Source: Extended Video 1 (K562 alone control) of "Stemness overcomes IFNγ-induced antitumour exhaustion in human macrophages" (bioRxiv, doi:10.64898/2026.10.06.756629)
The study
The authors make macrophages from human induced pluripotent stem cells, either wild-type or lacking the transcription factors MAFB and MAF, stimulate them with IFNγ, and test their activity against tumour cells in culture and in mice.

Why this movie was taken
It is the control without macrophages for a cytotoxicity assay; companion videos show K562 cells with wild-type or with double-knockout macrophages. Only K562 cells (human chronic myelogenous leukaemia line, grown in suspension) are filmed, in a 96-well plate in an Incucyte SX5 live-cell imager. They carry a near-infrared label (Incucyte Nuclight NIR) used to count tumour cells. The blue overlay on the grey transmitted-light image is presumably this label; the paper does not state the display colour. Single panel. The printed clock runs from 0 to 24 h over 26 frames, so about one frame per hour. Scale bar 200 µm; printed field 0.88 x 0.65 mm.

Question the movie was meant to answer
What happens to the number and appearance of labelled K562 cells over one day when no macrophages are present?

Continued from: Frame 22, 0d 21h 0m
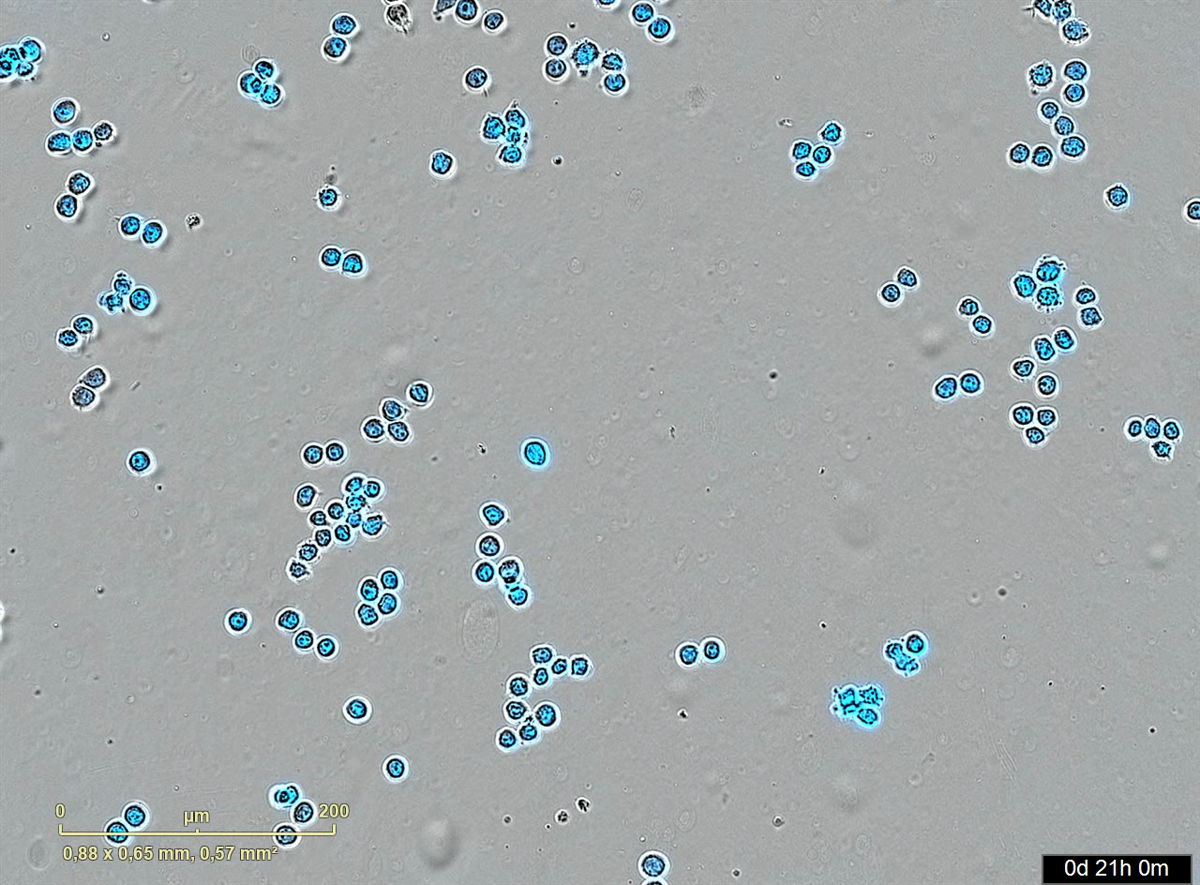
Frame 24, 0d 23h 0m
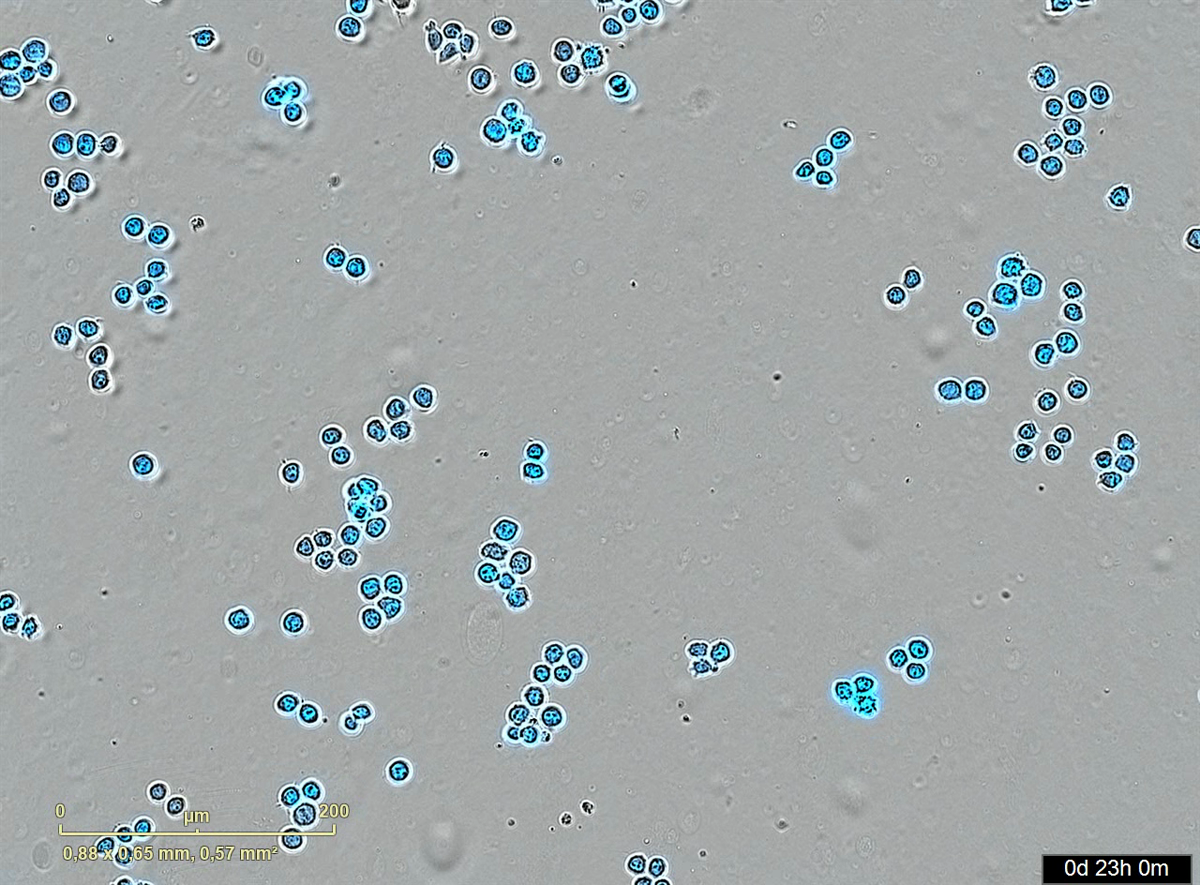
The K562 cells complete several mitoses, and intact cells now number roughly 160, about twice the start, helped by cells entering at the left and lower edges. The clearest case is the oval central cell, which is a touching pair by 22 h and still paired at 23 h. This supports the mitotic reading of its spread-out label, now compact again in both daughters.

The blebbed dumbbell at lower right has resolved into two smooth, labelled cells beside its partner, as expected after cytokinesis. The blebbed group just below became four distinct cells at 22 h, so both members of that pair probably divided, although overlap hides one now. At left, the ragged pair smooths while its large neighbour divides. By 23 h, the lone lower-left cell and one of an isolated lower-middle pair have also divided.

Three large right-hand cells lose their blebs without dividing, another sign that roughness is reversible. Old remains persist uncleared, with no clear new death.

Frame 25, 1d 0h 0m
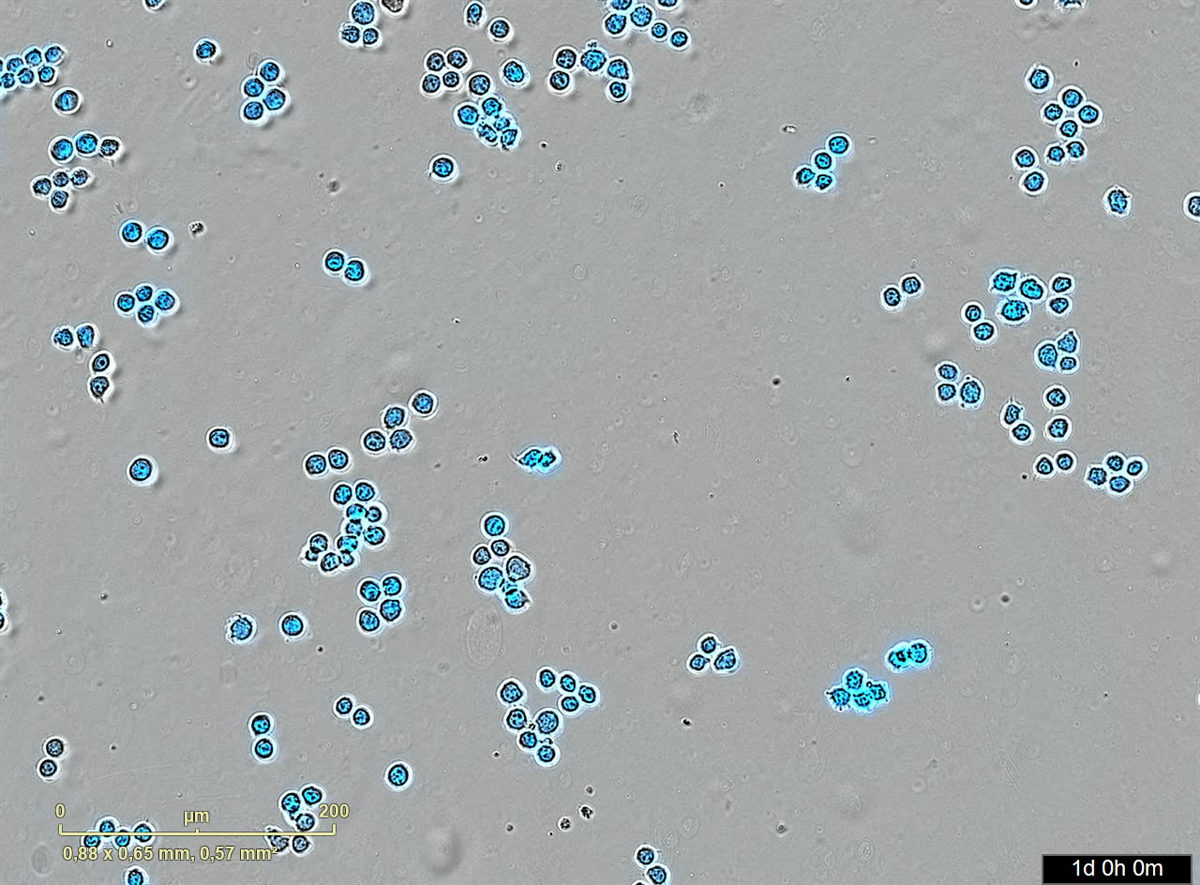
The K562 cells finish the day still dividing, with roughly 170 intact cells in view, about twice the start. That fits a one-day doubling, though exchange at the edges contributes. In the isolated right-hand pair, the larger cell gives way to two small labelled ones beside their partner. In the central six-cell cluster, a ragged, pale cell is replaced by a smooth pair, and a small group at the left edge goes from three to four. The strongly labelled lower-right group now shows four cells, supporting the earlier view that overlap hid one.

The central daughters turn angular, one with a pointed process, but keep their label, so this is probably cortical activity. Four weakly labelled upper-middle cells become smooth and round, again showing reversible shape change.

Old remains persist uncleared and no new death is clear. Without macrophages, then, growth far outweighs the few spontaneous deaths, although weakly labelled or unlabelled cells could make a label-only count too low.

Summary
K562 cells are leukaemic blasts kept cycling by BCR-ABL signalling. Alone, they divided throughout the day and few died. About 80 intact cells at 0 h became roughly 100 by 3 h, 105-110 by 8 h, low to mid-120s at 14-18 h and about 170 at 24 h. From 3 h onward this averages one doubling in about 26 h. The first three hours and the last six rose faster than that, so cells drifting into view must have added to division; losses at the edges probably helped to flatten the count at 15-18 h.

Dividing cells typically enlarged, and in some the label became pale and spread out, probably because the nuclear envelope had broken down. Two smaller cells then appeared, with compact label. The clearest sequences were in a pale pair at left-centre (18-20 h) and in the lone central cell (oval at 21 h, a pair by 22 h). Daughters often stayed together, so scattered singles and pairs gave way to small clusters.

Two cells probably died spontaneously around 10-11 h. Their remains broke up or lost label, and some persisted, as expected without phagocytes.

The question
Without macrophages, labelled K562 cells roughly double in a day. Most stay intact and labelled, and many become temporarily ragged or blebbed; there is no wave of death. The movie answers this clearly for direction and appearance: compare 0, 8, 14, 18 and 24 h, with divisions best seen at 20-23 h. It answers only partly for exact rates. Counts are approximate, cells cross the edges, clusters overlap and there is no death marker. This is one field of one well, so it cannot show variation between wells or, by itself, what macrophages do.

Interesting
1. *Label level appears to run in lineages.* An unlabelled cell gave two unlabelled daughters at 12 h, while the bright lower-right group stayed bright. This could reflect reporter silencing or differences at its integration sites. Confidence is fairly high for the unlabelled pair and moderate for the rest. Sort dim and bright cells, regrow clones and measure reporter and DNA content.

2. *Ragged outlines are usually reversible.* Some ragged cells divided, as at upper left (ragged at 5 h, two cells at 6 h); others smoothed without dividing (three right-hand cells by 23 h). This could reflect actomyosin activity, partly linked to mitosis, so shape alone could overcall death. Confidence is high for reversibility, low for mechanism. Film every few minutes with a chromatin marker and death dye, with and without myosin inhibition.

3. *Dead fragments can keep label for hours.* Bodies formed near the bottom by 10 h still held label at 15 h and had lost it by 16 h, perhaps through membrane leakage. The other dying cell, in the central cluster, lost nearly all its label between 10 and 11 h, so the delay varies. Label counts could therefore lag behind death. Confidence is moderate, from two cells. Add annexin V and a membrane-impermeant dye, and time label loss after induced apoptosis.

